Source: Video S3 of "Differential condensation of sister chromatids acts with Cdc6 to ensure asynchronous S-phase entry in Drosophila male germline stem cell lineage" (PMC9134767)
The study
The authors use live and fixed high-resolution microscopy to follow histones and other chromatin-associated proteins through the cell cycle of male germline stem cells (GSCs) in the Drosophila melanogaster testis. A GSC divides to give one GSC and one gonialblast (GB).

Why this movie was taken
It is part of a set filming total core histones in living germ cells without cell-cycle arrest. Here a GSC in a dissected adult testis expresses fluorescently tagged H4 from a transgene driven by nanos-Gal4 (eGFP or mCherry; the text is not consistent). The single grey panel shows H4 signal, brighter where there is more tagged H4. Spinning disc confocal, 63x. Yellow asterisk: hub (the niche). The orange dashed line probably outlines the cell; the green and red dashed circles probably mark the hub-side and opposite-side regions. Magenta clock from -30 to 05, probably minutes; 8 frames. Scale bar probably 5 µm, as in the matching figure.

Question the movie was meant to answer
How is total H4 distributed in the GSC over time, and how much is on the side towards the hub and the side away from it?

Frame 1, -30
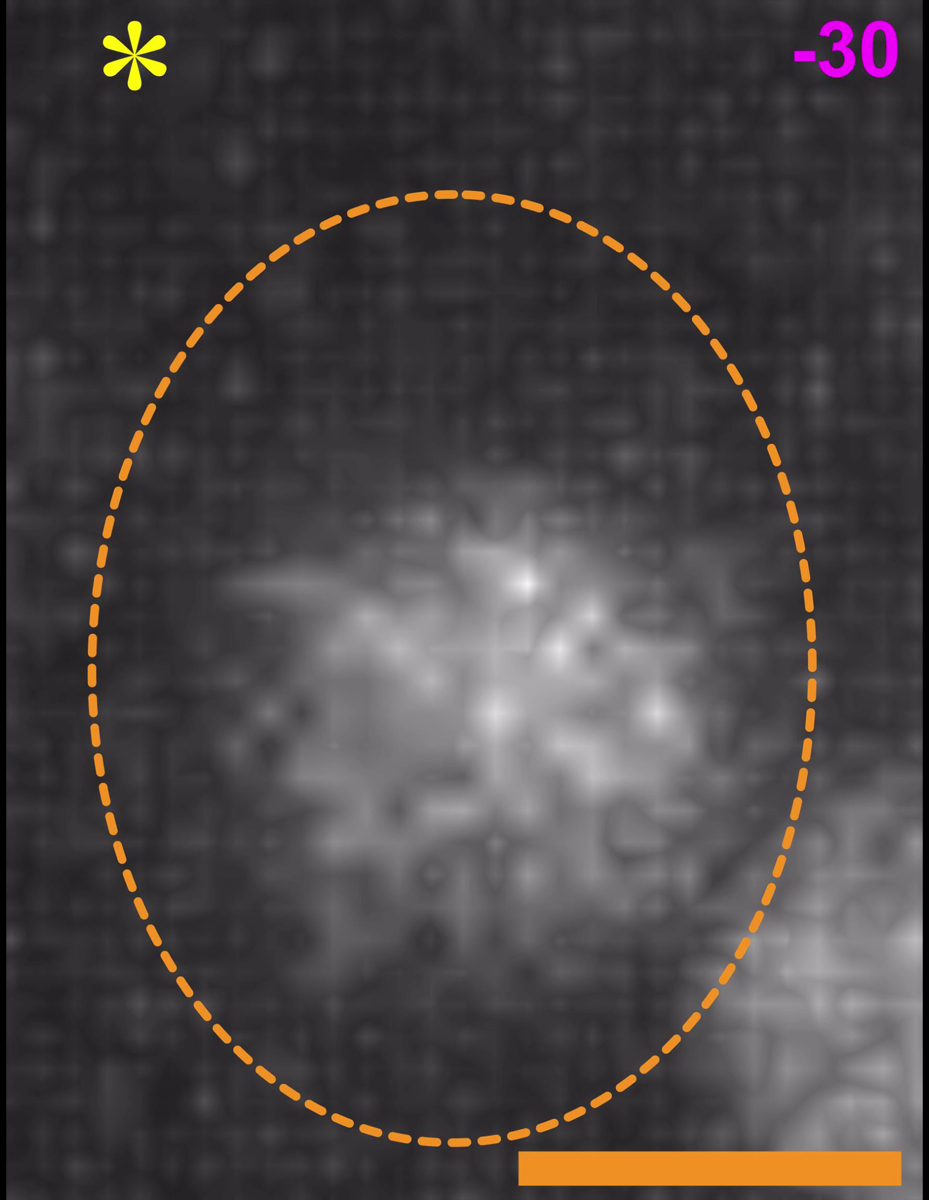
A male germline stem cell (GSC) sits against the hub, the somatic niche whose signals keep it undifferentiated. It normally divides perpendicular to the hub, so the daughter that keeps contact stays a GSC and the one displaced becomes a gonialblast. Earlier work reported that old and newly made H3 and H4 can segregate unequally in this division; for H3.1 another group, using a different tagging method, finds symmetric segregation (PMC12993950). This H4 is tagged as one total pool, so the movie asks a different question: how much H4 each side holds, whatever its age. nanos-Gal4 drives the transgene in germ cells, which fits the absence of signal at the hub; the labelled nucleus at the lower edge probably belongs to a neighbouring germ cell.

At -30 the cell has one undivided chromatin mass, with nearly all visible H4 in it and little in the cytoplasm. The H4 is uneven, with bright clumps among dimmer regions and a ragged margin, and no metaphase plate or separate chromosome sets. That suggests late G2, which takes 9-12 h of a 12-16 h cycle in these cells (PMC9640340), or early prophase, when chromatin begins to condense; the clumps could equally be interphase heterochromatin, and one coarse frame cannot decide. With the sister chromatids not yet parted, there are no hub-side and far-side sets to compare.

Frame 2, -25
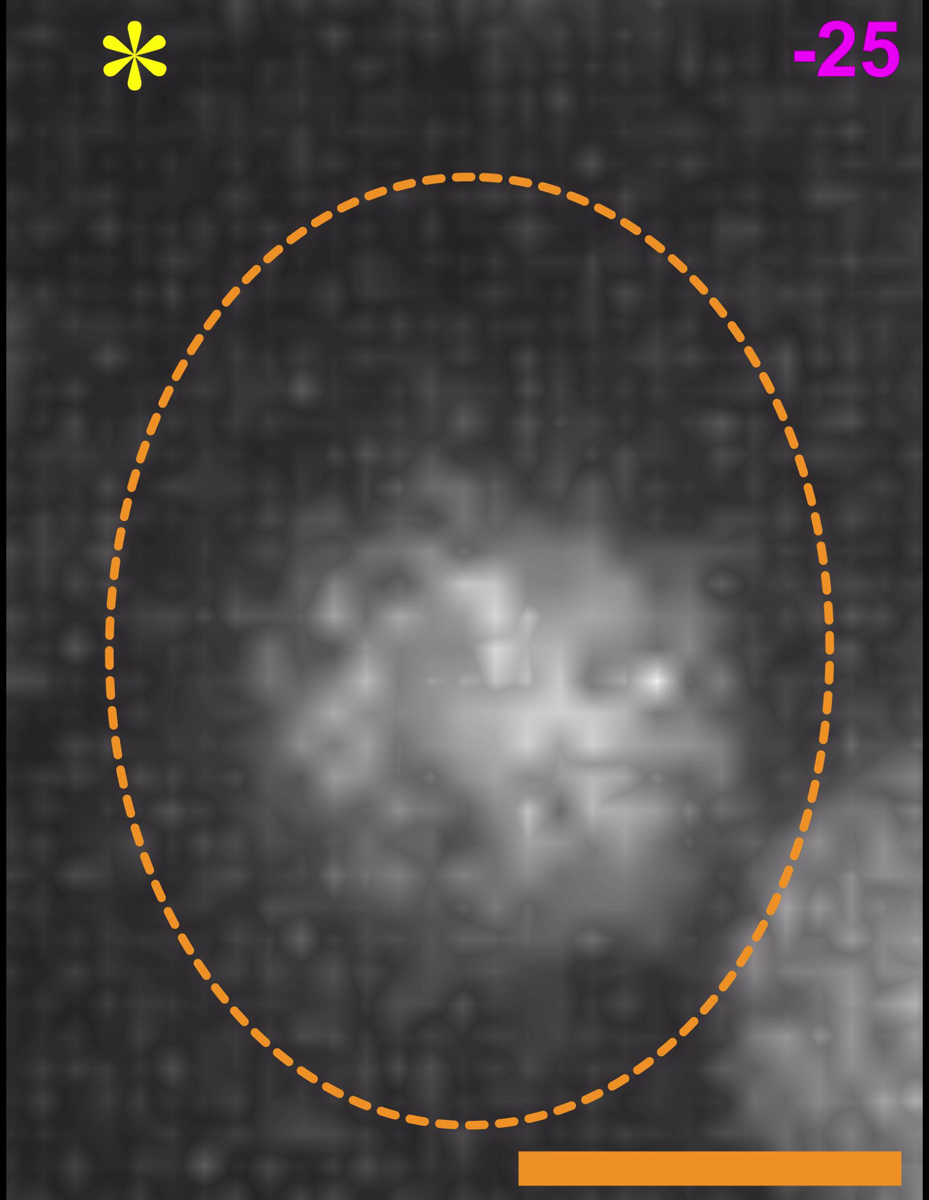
The GSC has not yet entered a recognisable mitotic stage. Its H4 still lies in one undivided chromatin mass, with no plate and no sign of sister sets parting. Within the mass the chromatin has rearranged: H4 now fills a broader bright central domain, and a separate clump stands out on one flank beyond a dimmer gap.

Early condensation could produce this, as condensin-driven folding gathers loose chromatin into denser territories. But the mass has hardly shrunk, and five minutes is long enough for chromatin to shift or the nucleus to turn through the focal plane, so late G2 remains equally possible. H4 stays concentrated in the chromatin, with no visible release into the cytoplasm, as expected for a histone held stably in nucleosomes. The uneven brightness inside this mass says nothing yet about what each daughter will receive.

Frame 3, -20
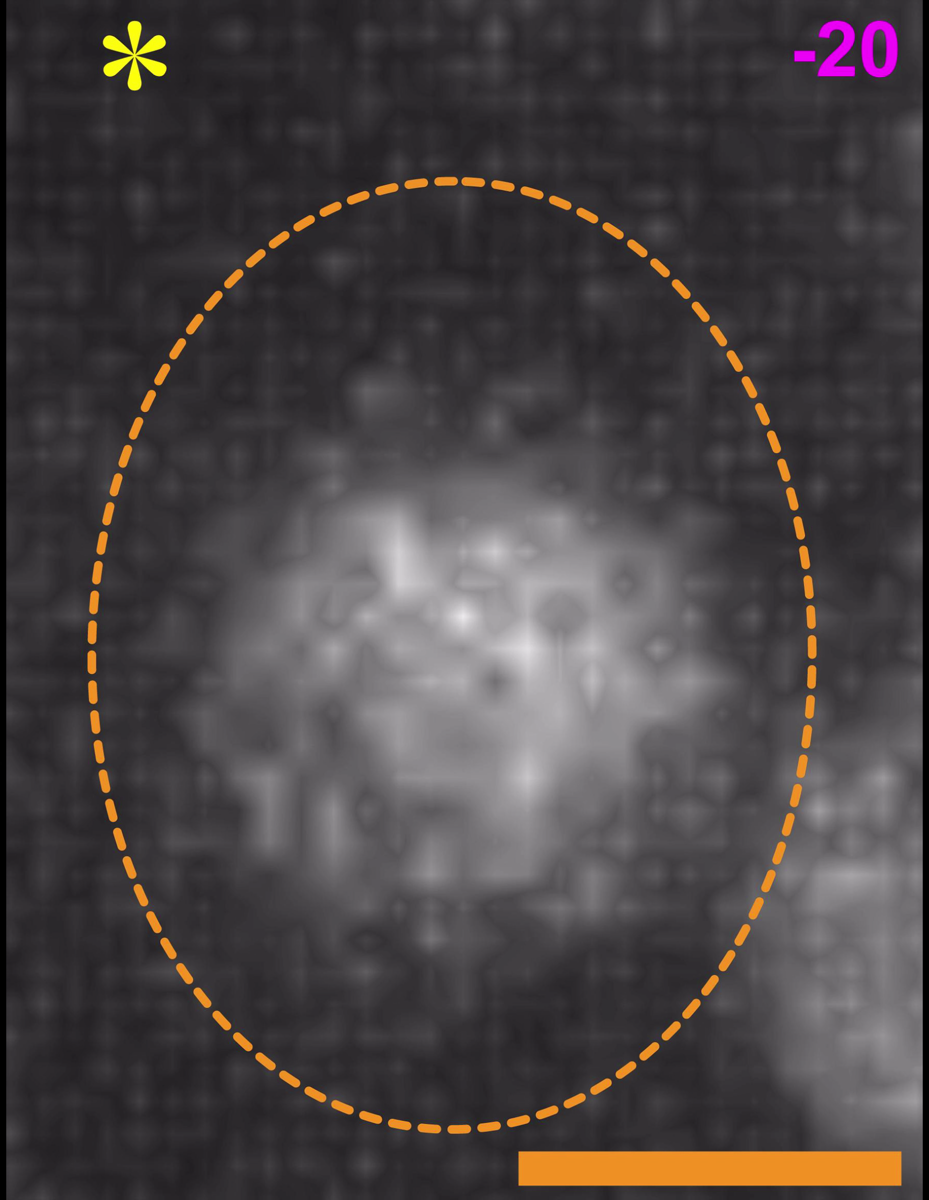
The GSC still holds its H4 in one undivided chromatin mass, and the chromatin has not condensed further. The mass spans about as much of the cell as before, perhaps slightly more, and H4 is spread more evenly through it. The dim gap that set off the flank clump at -25 has filled in, and small bright foci now lie in other places, mostly in the hub-side half.

This weakens the early-condensation reading of the -25 rearrangement: a nucleus steadily entering prophase should become more compact and coarsely clumped, not more even. Late G2 now looks somewhat more likely, with chromatin shifting or the nucleus turning so that different heterochromatic regions come into view, though early prophase is not excluded and single foci are near the noise level. H4 remains largely confined to the chromatin. The hub-side foci are not a sign of unequal inheritance, because no sister sets have parted.

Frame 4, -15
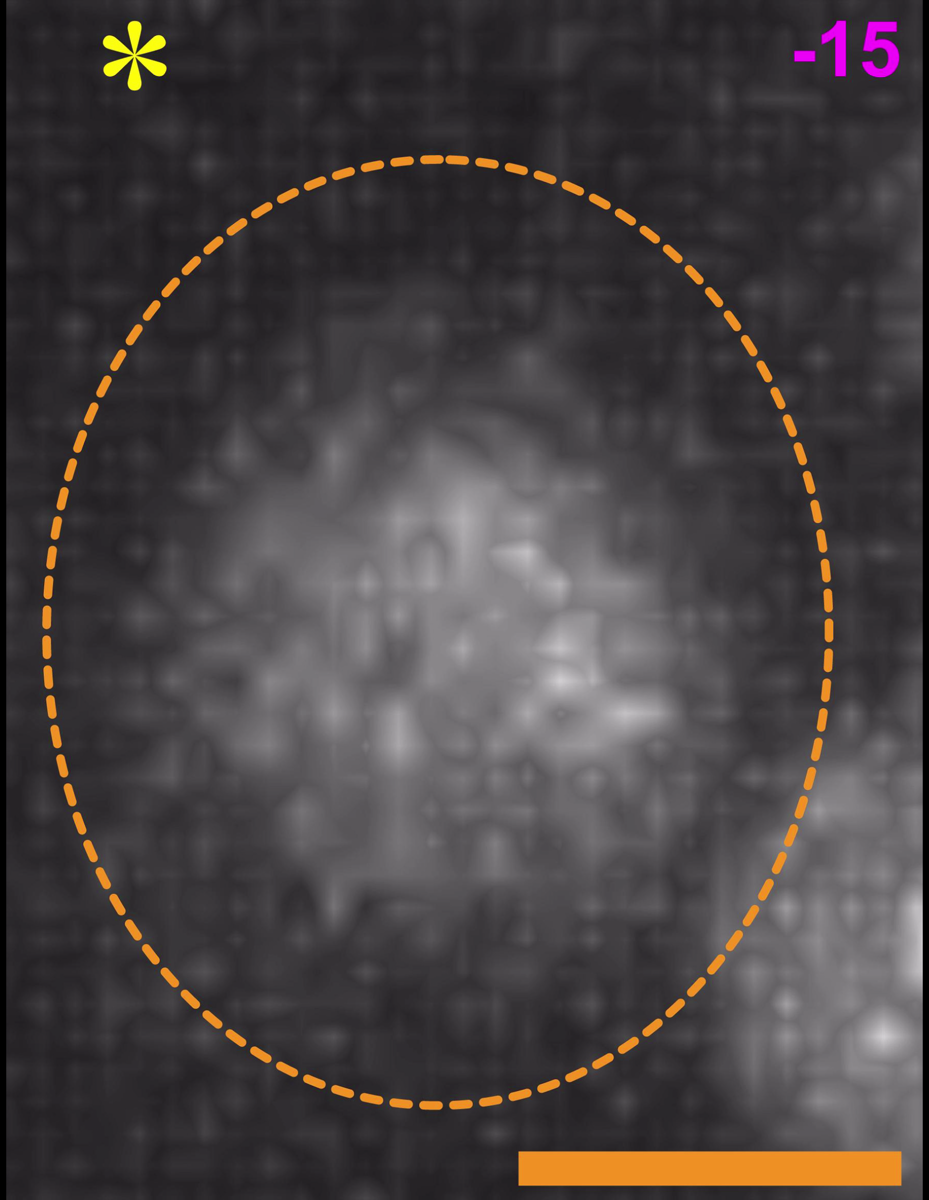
The GSC's chromatin is still one undivided mass with no plate, but its H4 has begun to spread outward. The core of the mass is roughly 15% dimmer than at -20, while the share of H4 lying more than 3.5 µm from its centre has risen from about 17% to 24%, most clearly toward the hub. H4 is brightest in a patch on the flank facing the neighbouring germ cell, and the hub-side foci have faded.

The total H4 signal in the cell's section is unchanged, so the dimming reflects redistribution rather than loss or bleaching. A swelling nucleus would dilute H4 in this way, and so would an envelope starting to let loosely held H4 out; a tilted or shifted section through the nucleus could mimic either. The neighbour's nucleus looks brighter but has moved farther into view, so it says little about focus. The drawn cell outline is wider, which might reflect early mitotic rounding, but the membrane is unlabelled. Late G2 and prophase both remain possible, and the outward spread now favours a cell approaching mitosis.

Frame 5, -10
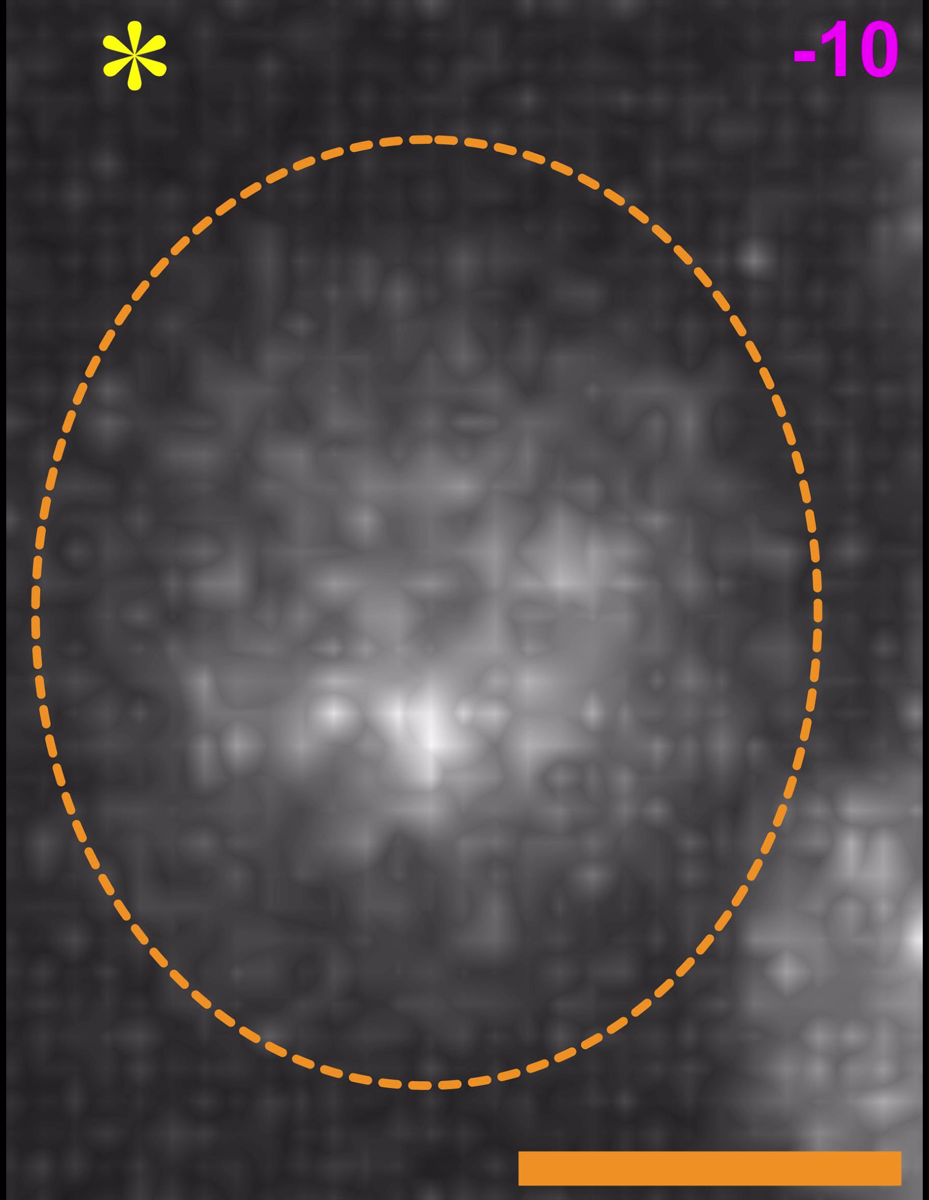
The GSC has probably entered mitosis: part of its H4 is condensing while another part spreads through the cell. H4 has gathered into a compact clump about 1.5 µm beyond the cell centre, about a third brighter than anything in the mass at -15, with a weaker patch nearer the hub. Condensin-driven folding packs more nucleosomes into each volume, so it would raise H4 signal locally without any new H4; a heterochromatin block turning into focus could look similar.

Around these clumps dim H4 now reaches through most of the cell, with about 30% of the signal lying more than 3.5 µm from its centre, against 16-17% up to -20. Clumps and haze growing together are hard to explain by simple defocus. The likeliest cause is that the nuclear envelope has become permeable and releases H4 not fixed in nucleosomes; in another GSC of the same study, newly made H3 fills the nucleus and then spreads through the cell in this way before the chromosomes part, while old H3 stays on the chromosomes. The envelope itself is unlabelled here. There is no plate and no parted sister sets, so the far-side clump is not unequal inheritance.

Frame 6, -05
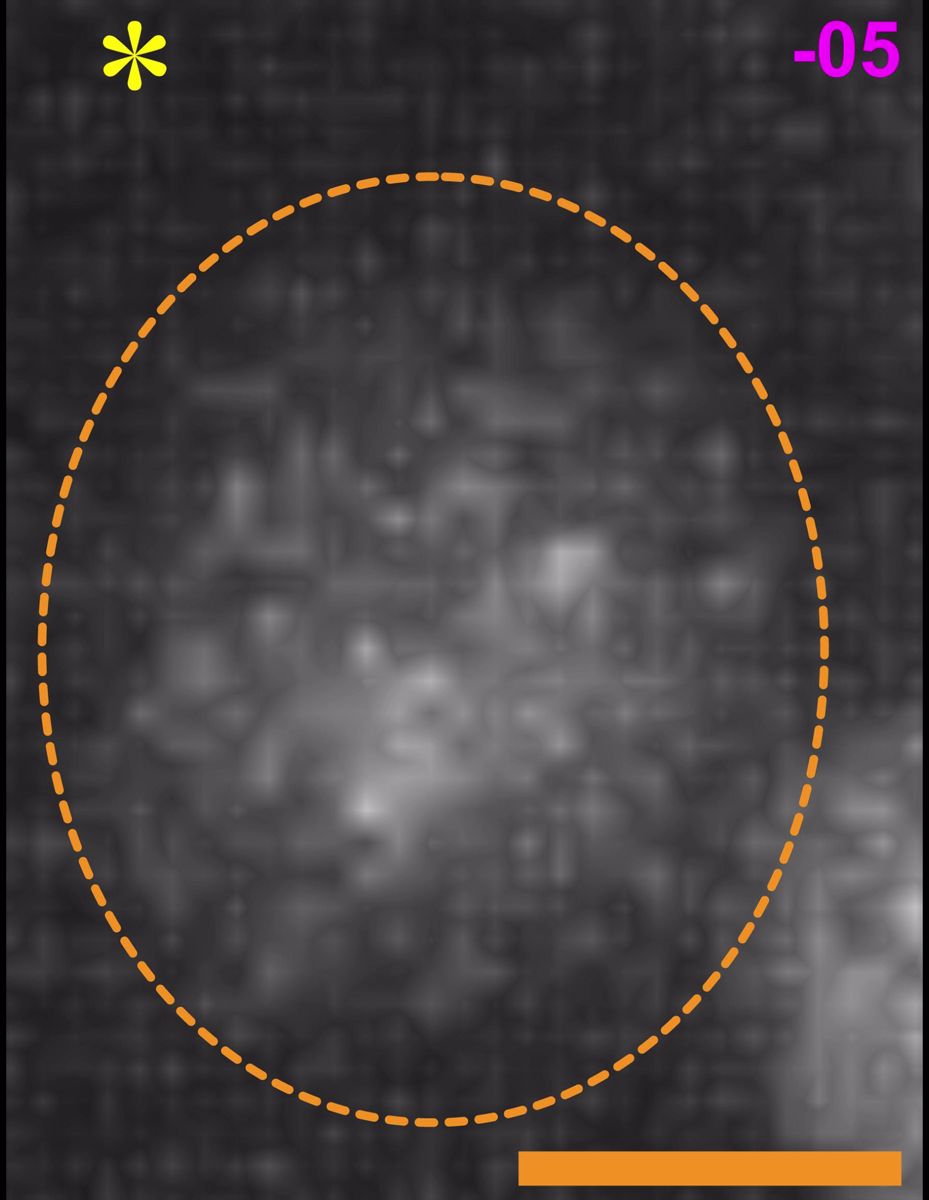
The GSC is probably in prometaphase, with condensed chromatin moving inside a cell already filled with dispersed H4. The -10 clump has dimmed by about a third and loosened into an irregular streak that reaches about 1 µm farther from the hub. The smaller hub-side patch has kept both its place and its brightness, and weaker patches lie scattered around both. Chromosomes jostling on a young spindle could give this pattern, as could part of the chromatin leaving the focal plane.

The neighbour's nucleus and the hub-side patch hold their signal, so general bleaching is a poor explanation, and the cell's total falls only about 14%, which argues against wholesale H4 loss. The dim H4 between and around the patches persists, still with about a third of the signal far from the chromatin centre. That it lasts into a second frame makes released H4 a better reading than a momentary blur. The streak is too loose to call a metaphase plate, and no sister sets have parted, so hub-side and far-side inheritance still cannot be compared.

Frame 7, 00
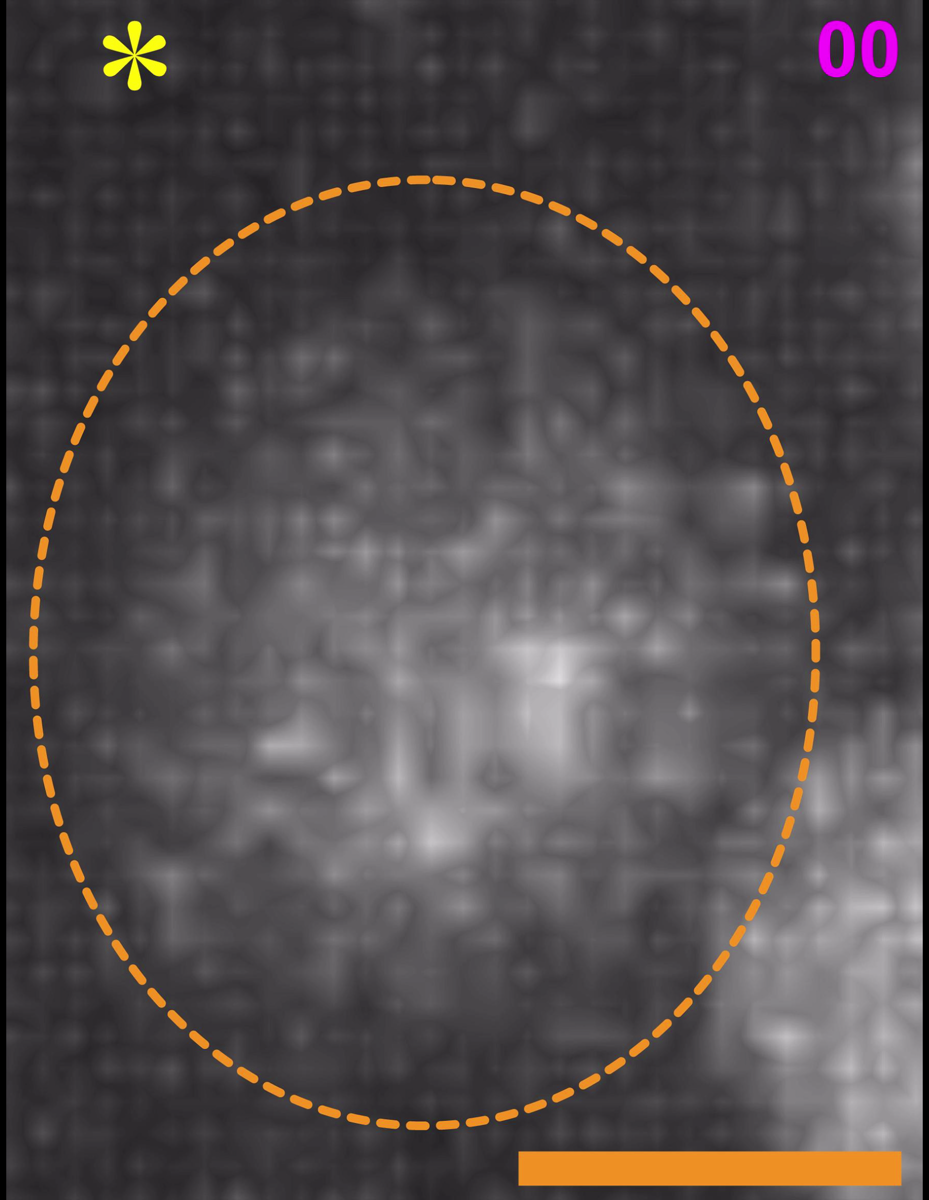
The GSC may be congressing its chromosomes toward the cell's middle, though it has no clear metaphase plate. H4 has regathered into a bright block at the equator, on the flank facing the neighbouring germ cell. Weaker clumps continue across the cell just on the far side of its centre, and the separate hub-side patch is no longer distinct. Spindle microtubules drawing condensed chromosomes together could produce such a loose band across the hub axis. In the other movies of this study the clock reads 00 just before the chromosome sets part, so time zero probably marks the end of prometaphase or metaphase.

The whole picture is brighter, including the space outside the cells; above that background the cell's H4 total has risen only about 10%, so this is mostly an imaging change and not new histone. Dim H4 still fills the cell for a third successive frame, with about a third of the signal far from the chromatin, as expected while no envelope confines released H4. No sister sets have parted.

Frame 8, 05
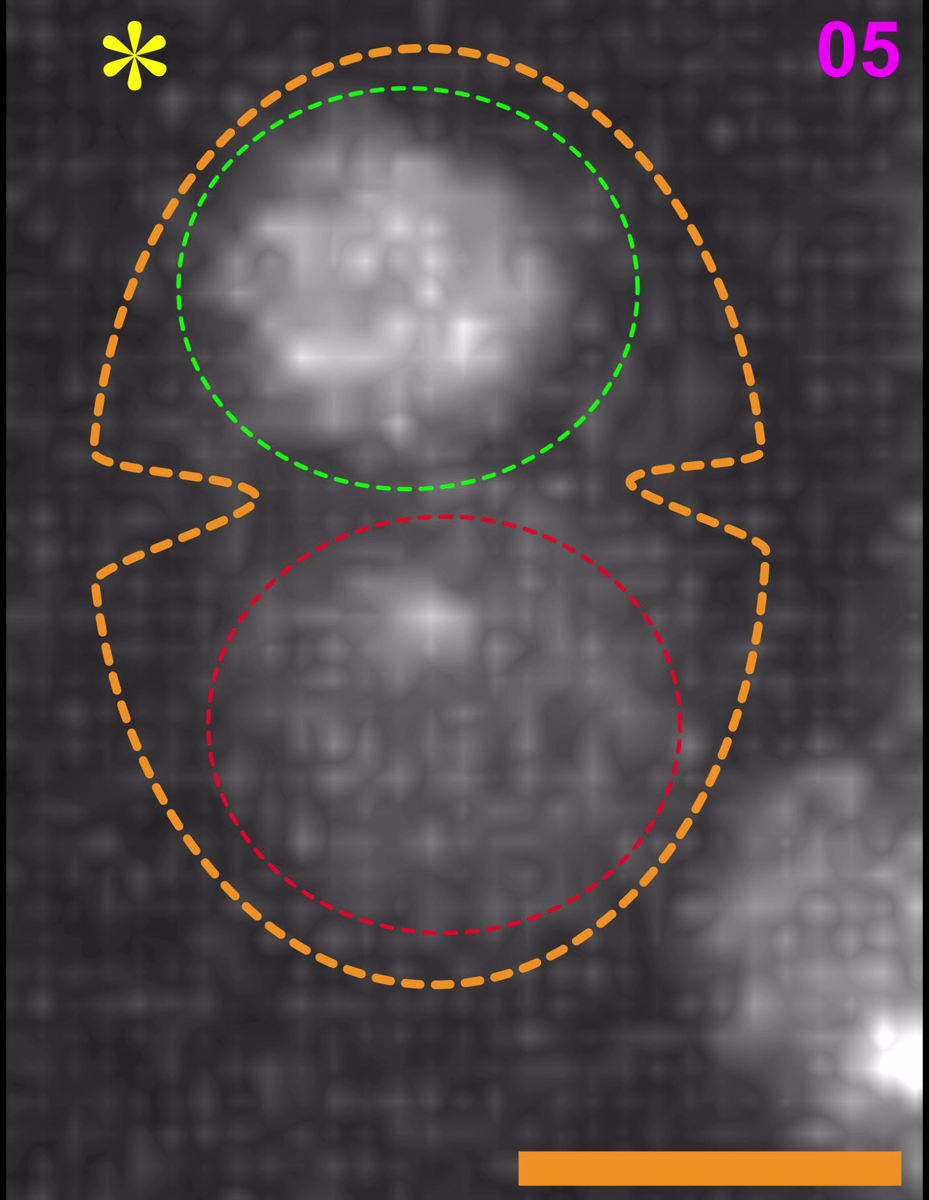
The GSC appears to have gone through anaphase between samples and now looks late-mitotic, probably telophase. Its H4 is split along the hub axis into a bright, rounded hub-side mass about 4.4 µm across and a much dimmer far-side domain about 6 µm across, with one small clump facing its sister. The hub-side cytoplasm is nearly clear of the H4 that filled the cell at 00, so the prospective GSC has probably re-formed its nucleus and taken up loose histone. The pinched outline implies cytokinesis, but the membrane is unlabelled.

The sides can now be compared: the hub-side region holds about 1.5 to 1.9 times as much H4 signal as the far-side one, depending on background. Because the tag marks the total pool, sorting of old from new histone alone would not unbalance it; a real difference could mean more nucleosomes per length of DNA on one sister set. But the far clump covers only about a tenth of the hub-side mass's area and cannot be a whole sister set, so most far-side chromatin must lie within the dim domain or outside the focal plane. The two sides are also only 5-6 µm apart, against about 8 µm in two other GSCs of the study, which suggests a tilted division or an earlier stage. The ratio is therefore an upper guide, not a measure of inheritance.

